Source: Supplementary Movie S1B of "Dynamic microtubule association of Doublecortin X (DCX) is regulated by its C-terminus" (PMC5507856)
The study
The authors use fluorescence recovery after photobleaching (FRAP) in living cultured cells to study how DCX associates with microtubules. They compare full-length DCX with a version lacking its C-terminal region, under drug treatments or hyperosmotic stress.

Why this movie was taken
It is the untreated, full-length DCX recording. COS-1 cells (monkey, fibroblast-like, chosen because they have no endogenous DCX) were transfected to express GFP-tagged full-length human DCX (green), which labels microtubules and microtubule bundles. Single panel, Leica SP5 confocal, 63x objective, 37 °C. The protocol was ten pre-bleach images, a 1 s full-power laser bleach of a small region containing microtubule structures, then one image every 3 s for 60 s. The bleached region is not marked in the frames supplied. No clock or scale bar is visible; the file has 60 frames, some repeated, so the exact time of each frame is uncertain.

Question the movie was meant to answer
What happens to GFP-DCX fluorescence in the bleached region over time, compared with the rest of the cell?

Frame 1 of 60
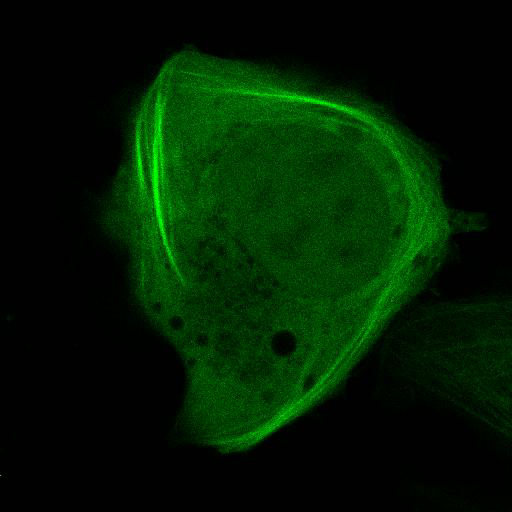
This COS-1 cell has no DCX of its own, so every GFP signal reports the introduced protein, which is split between two pools. One is bound to microtubules: GFP-DCX is concentrated on thick, curved bundles that sweep along the cell periphery and around the large, oval, dimmer area that is probably the nucleus. The other is a diffuse haze through the cytoplasm, probably unbound protein plus DCX on microtubules too fine or out of focus to resolve; round vacuole-like compartments exclude it.

In other work, DCX binds in the groove between protofilaments, where it stabilises microtubules, and it promotes their bundling. The long, smoothly bent cables here fit that activity at high expression, whereas the dimmer neighbouring cell shows finer, more separate filaments.

Bright bundles do not mean that individual DCX molecules stay put; they could be exchanging constantly with the soluble pool. Bleaching will test this by destroying GFP in one patch without necessarily removing the DCX. Rapid refilling would point to unbinding and replacement by fluorescent molecules, while a lasting dark gap would point to stable attachment. For now the bundles show no obvious bleached gap, consistent with the pre-bleach steady state, although a still image cannot reveal exchange.

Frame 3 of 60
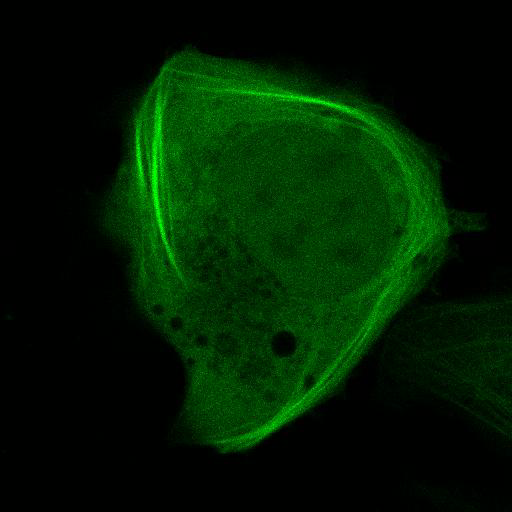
The GFP-DCX bundles remain in steady state: every major cable keeps its course and stays continuous, with no abrupt dark gap, so the targeted bleach has not visibly happened yet. The contrast between bundles and cytoplasmic haze also holds, meaning that DCX binding and unbinding are close to balanced, whatever the speed of exchange. This gives the baseline for judging later loss and recovery.

The cytoplasm around these cables is less still. Small GFP-excluding compartments clustered beside the probable nucleus change their arrangement from frame to frame, while the largest vacuole barely moves. They are probably vesicles or other organelles jostling, carried by motors or drifting through the focal plane; the images cannot separate these. The bundles thus behave as a comparatively stiff, persistent scaffold, although that says nothing about how long each DCX molecule stays bound.

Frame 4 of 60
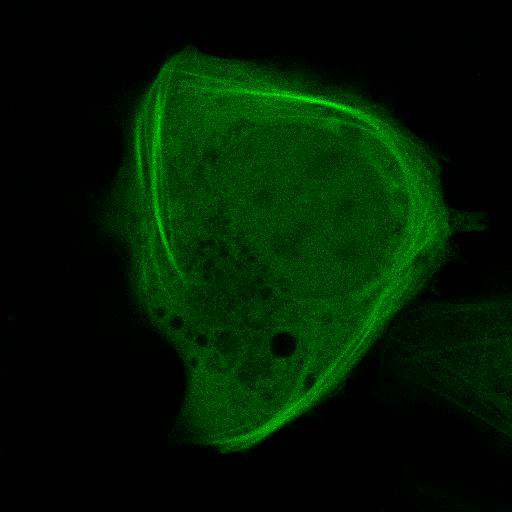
The bleach has just struck the cables along one flank: GFP-DCX there falls abruptly, the peak of the main cable to about 60% and the outer cable to about 65% of their earlier level. The loss centres on the middle of the cables and takes in the surrounding cytoplasmic haze, over a patch roughly half as wide as the nucleus. The nucleus, the far flank and most of the top cable keep their brightness and detail, so a shift in focal plane does not explain it.

Bleaching destroys GFP without necessarily removing DCX or the microtubule beneath. The dimmed cables keep their course and stay continuous, which fits an intact scaffold still carrying darkened DCX. The loss fades gradually toward both ends of the main cable, reaching only about 10% near its lower tail. Such soft edges are expected if DCX molecules are already mixing in and out of the patch during the bleach and before this image, although spread of the laser light would also blur them.

The small compartments beside the nucleus rearrange again, while the largest vacuole holds its place.

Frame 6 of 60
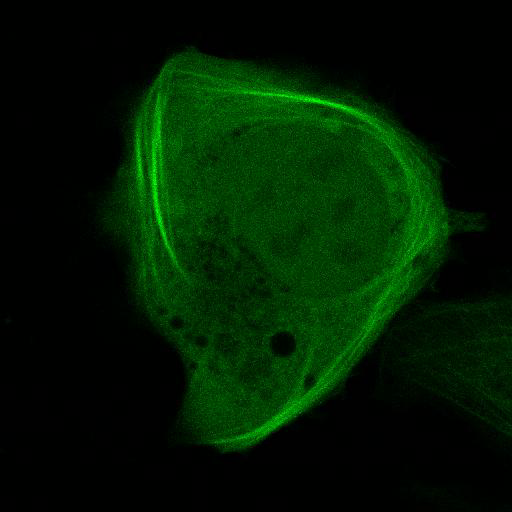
Fluorescent DCX is rapidly refilling the bleached flank cables. About half of the lost signal at the cable peak is back one image after the loss, and over 60% by now, on unchanged courses. New microtubule growth is an unlikely source, because the same strands brighten along their length rather than being replaced from one end. DCX is therefore probably unbinding and being replaced on microtubules that persist, although molecules sliding along the lattice could contribute.

The haze in the patch brightens together with the cables. Replacement on the microtubule thus keeps pace with delivery of DCX through the cytoplasm, and the recovery reflects both diffusion and binding. Meanwhile cable segments just outside the patch lose signal: the upper stretch slips from about 90% to 88% of its starting level and the near end of the top cable from 95% to 90%. That is what exchange predicts, as bleached DCX leaves the patch and takes places next door, and a reversible flicker of GFP would not produce it.

The nucleus and far flank stay level. The small compartments beside the nucleus rearrange again amid the stable cables.

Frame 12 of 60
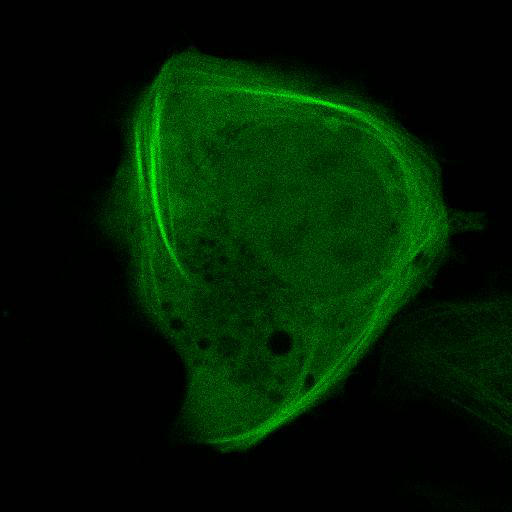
GFP-DCX keeps returning to the bleached flank cables, but more slowly: the cable peak climbs from about 85% to 92% of its starting brightness, so some 85% of the loss has now been made good. Most cable-bound DCX here must therefore be replaceable, not locked in place. The slowing is expected as the patch comes level with its surroundings; a smaller, slower pool of DCX could add to it.

The segments that dimmed next to the patch also brighten again along the upper flank, while the near end of the top cable is only beginning to recover. Bleached and fluorescent DCX are evening out over a widening area, mixing along and between neighbouring cables. The far flank stays close to its starting level.

The microtubules keep their courses during this turnover; a thin strand inside the main flank cable becomes slightly crisper. GFP-excluding specks grow more evident between that cable and the nucleus, probably organelles moving in or coming into focus, and the largest vacuole shifts slightly toward them.

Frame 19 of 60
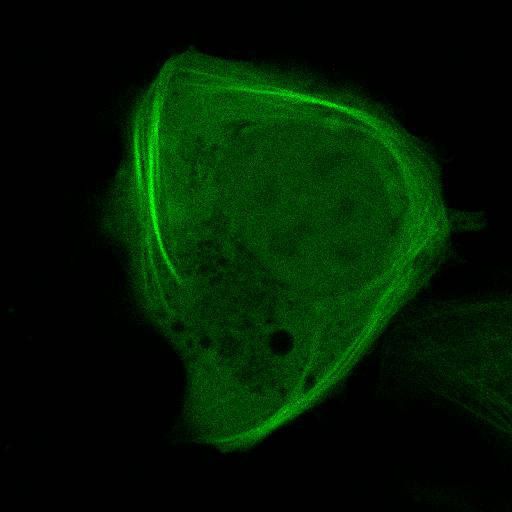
The bleached flank cables finish most of their recovery: GFP-DCX at the cable peak reaches about 96% of its starting brightness relative to the unbleached parts of the cell, so about 90% of the loss has been replaced. The climb is now shallow, and little of the DCX here behaves as permanently attached. Neighbouring segments also approach their earlier level as bleached molecules spread through the cell.

The scaffold adjusts while its DCX turns over. The main flank cable's lower tail moves toward the cell edge by roughly the cable's own width, while the thin strand just inside it becomes hard to follow lower down. Probably these microtubules are bending or sliding within a bundle, or tilting through the focal plane; shortening cannot be inferred from the tail alone. A cable can thus move as a unit although its individual DCX molecules keep changing.

The organelles are more changeable. GFP-excluding specks between this cable and the nucleus fade and reappear, and an oval compartment in the far-flank bundle disappears from view. Transport and movement in depth could both contribute.

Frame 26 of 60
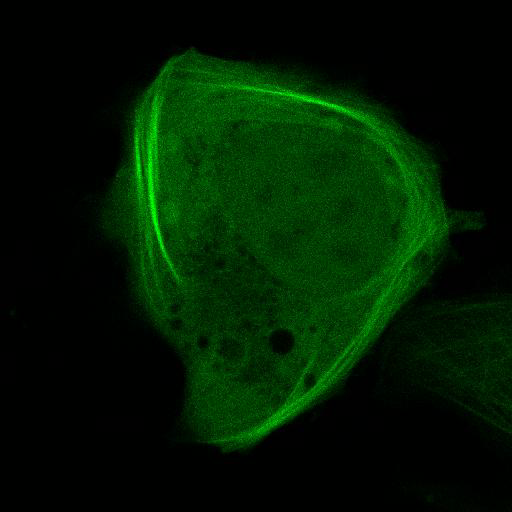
GFP-DCX on the bleached flank cables levels off at nearly its starting brightness relative to the unbleached cell, with about 96% of the loss at the cable peak replaced. The bound and soluble pools are close to a new steady state in which bleached molecules are diluted among fluorescent ones. Binding and unbinding presumably continue, but they no longer show because every part of the cell now holds a similar mixture. The main flank cable still ends in the same curved tail.

The cytoplasm around the cables keeps reorganising. GFP-excluding compartments near the lower end of the flank cables shift into a new arrangement, a ring-like outline around one of them becomes clearer, and a small one appears beside the largest vacuole late on. They are probably vesicles moving between fixed tracks or through the optical section. Two soft patches of stronger GFP-DCX signal between the main cable and the nucleus become clearer; unlike the cables they have no filamentous form, so they may be organelle-poor cytoplasm rich in soluble DCX.

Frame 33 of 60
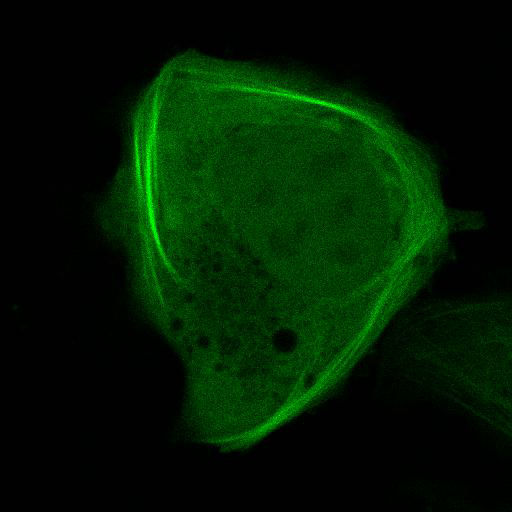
GFP-DCX on the flank cables holds its recovered level, within a few per cent of the start relative to the unbleached cell, so DCX exchange has no further visible effect. What changes now is the shape of the bundles. The outer flank bundle's lower end resolves into a distinct, tapering strand, while the main cable's tail becomes softer at its tip. Probably the strands are bending or tilting through the optical section; new DCX binding or microtubule growth cannot be excluded for the outer strand.

Among the organelles, the largest vacuole creeps slightly toward the far flank, while smaller GFP-excluding compartments beside the nucleus keep rearranging. The ring-like outline and the small compartment beside the vacuole become hard to see, and another compartment becomes visible lower down. Transport and movement in depth could both contribute.

The soft GFP-DCX patch higher beside the main cable also fades, whereas the lower one remains visible. They are not both fixed features of the cytoplasm at this depth.

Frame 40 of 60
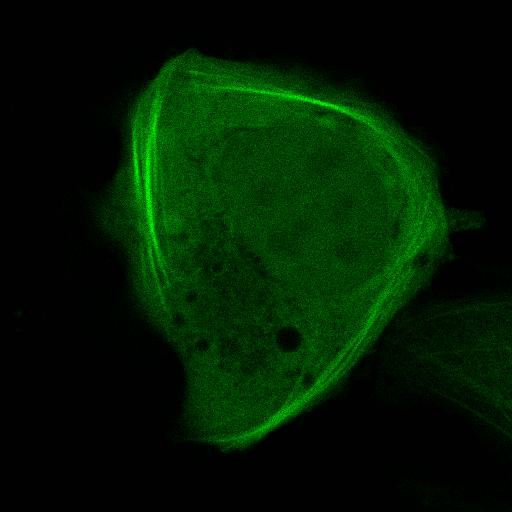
The free end of the main flank cable reorganises while the rest of the GFP-DCX scaffold holds. Its tail, which curved inward toward the organelle cluster, swings progressively toward the cell edge, becomes straighter and resolves into several finer, dimmer strands beside the outer bundle. A change in one direction over successive frames suggests real bending and partial splaying of the microtubules, perhaps pushed by organelles or motors, although a tilt through the optical section could add to it. So DCX-decorated bundles are stiff along their length but can still flex and loosen at their ends. The tail's dimming accompanies this change of shape, with no fixed gap that refills, so it is not evidence of bleaching or DCX turnover.

Thread-like GFP-excluding shapes become clearer along the nuclear rim, possibly mitochondria or ER, and a compartment becomes distinct within the far-flank bundle. The largest vacuole creeps slightly further toward that flank. The lower soft GFP-DCX patch sharpens into a rounded form, making simple organelle-poor cytoplasm a less secure explanation.

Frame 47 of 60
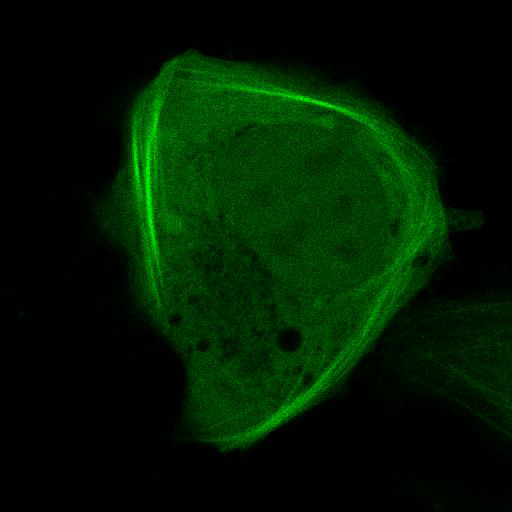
The main flank cable's loosened end keeps moving outward: its GFP-DCX strands swing further toward the cell edge, straighten and lie closer together by the end. This continued motion in one direction strengthens the case for real bending, while the splaying described earlier partly reverses. DCX-decorated microtubules can therefore separate and draw together at a bundle end while the upper stretch nearly holds its course. Cross-linking by DCX may help regather them, but organelle pushing or motor forces could do the same. If DCX cross-links them, individual links need not last, because the DCX on these cables was largely replaced within a few images of the bleach.

A band of GFP-DCX signal along the top of the nucleus becomes clearer again, running toward the brighter patch that has sat on the rim since the start, while a GFP-excluding thread persists on the rim beside it. The band may be microtubules curving over the nucleus or cytoplasm squeezed against it; slight drift in depth could also reveal it. Small compartments near the cable's tail shift, but the largest vacuole is nearly still.

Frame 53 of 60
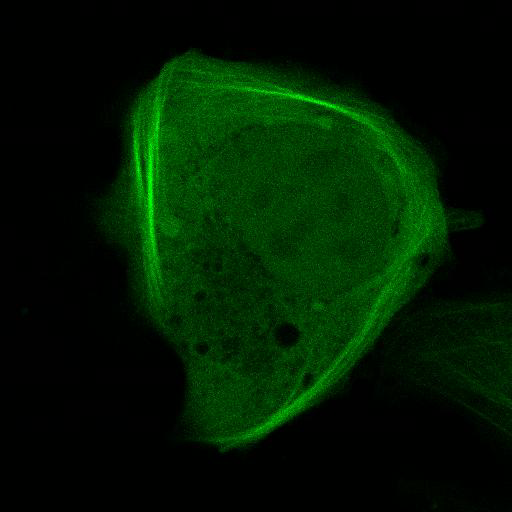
The main flank cable's free end stops swinging outward. Its GFP-DCX strands stay close to the cell edge, but the tip becomes softer and slightly more spread, so the regathering described earlier does not last. The strands seem only loosely coupled at their ends, although tilt through the optical section could also soften the tip. Higher up, the shafts remain straight and continuous, as expected if bundling is tighter along the shaft than at the end, and the main one eases slightly back toward the nucleus.

Among the organelles, a GFP-excluding compartment at the cable's tip fades, while one just inside it sharpens and creeps inward, and a pair becomes distinct nearer the nucleus. The largest vacuole drifts toward the nucleus instead of the far flank, so its earlier creep was probably passive jostling rather than directed transport.

The soft GFP-DCX patch beside the main cable gains a sharper outline; its nature remains unclear. The once-bleached cables are still as bright as before the bleach relative to the rest of the cell, so the replacement of their DCX was lasting.

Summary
GFP-DCX in this COS-1 cell divides between thick, curved microtubule bundles along the periphery and a diffuse, probably mostly soluble pool. DCX is known to stabilise microtubules by binding where four tubulin dimers meet (PMC7726794), which fits the long, smoothly bent cables. Timing is in frames: 1-3 precede the bleach, 4-53 follow it, and 54-60 repeat frame 53. The 50 distinct post-bleach images do not match one every 3 s for 60 s, so seconds are uncertain.

Between frames 3 and 4 the bleach dimmed the cables and haze on one flank. GFP-DCX then refilled them quickly, by frames 5-6, more slowly to about frame 19, and levelled off by frame 26. The microtubule paths persisted during the rapid refilling.

The main flank cable's lower tail moved outward by about its own width before frame 19. From about frame 33 to 47 it swung further toward the cell edge, straightened, splayed and partly regathered; by frame 53 its tip had softened again. Its upper shaft moved much less. Organelles beside the nucleus rearranged throughout, while the largest vacuole drifted only slightly. The scaffold thus persists while its DCX turns over and its ends flex.

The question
The movie answers this clearly for this cell. In the bleached patch the main cable's peak fell to about 60% of its starting level, while the nucleus and far flank stayed at 100%. Relative to unbleached regions, about half of the loss was restored by frame 5, 63% by frame 6, 86% by frame 12, 91% by frame 19 and 96% by frame 26. Nearly all the DCX on these cables is therefore exchangeable. Neighbouring cable segments dimmed as the patch refilled, as expected if bleached DCX moved out and fluorescent DCX moved in. Recovery on persisting microtubules points to unbinding and replacement more than to microtubule turnover. Two other full-length GFP-DCX recordings from the study recover similarly at first, whereas GFP-tubulin in a smaller bleached spot recovers only about a third of its loss by frame 6.

Cables and haze brighten together, so the curve mixes diffusion with binding and gives no unbinding rate. A half-time in seconds needs verified timestamps, and the late values are less certain because the cables shift and gather. One control movie for each condition cannot show how much cells vary.

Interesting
DCX bundles hold their shape while their DCX is replaced (frames 4-26). If DCX cross-links these microtubules, many short-lived links may hold a bundle as well as a few lasting ones. I am confident of the turnover, less so that DCX itself is the link. Bleaching tubulin and DCX in separate colours on the same bundle, with spots of different sizes to separate diffusion from binding, would test it.

Bundle ends flex and loosen while shafts hold better (frames 19, 40, 53). This could mean weaker cross-linking at ends, or pushing by motors or organelles. I am fairly confident of the bending, less so of the splaying. Fast z-stacks with a tubulin label, with and without dynein or kinesin inhibition, would test it.

A rounded, non-filamentous GFP-DCX patch sharpens beside the main flank cable (frames 40, 53). It could be a DCX-rich assembly, microtubules seen end-on, or thicker cytoplasm. Confidence in its nature is low. Co-imaging tubulin and a soluble volume marker, then bleaching the patch, would separate these.

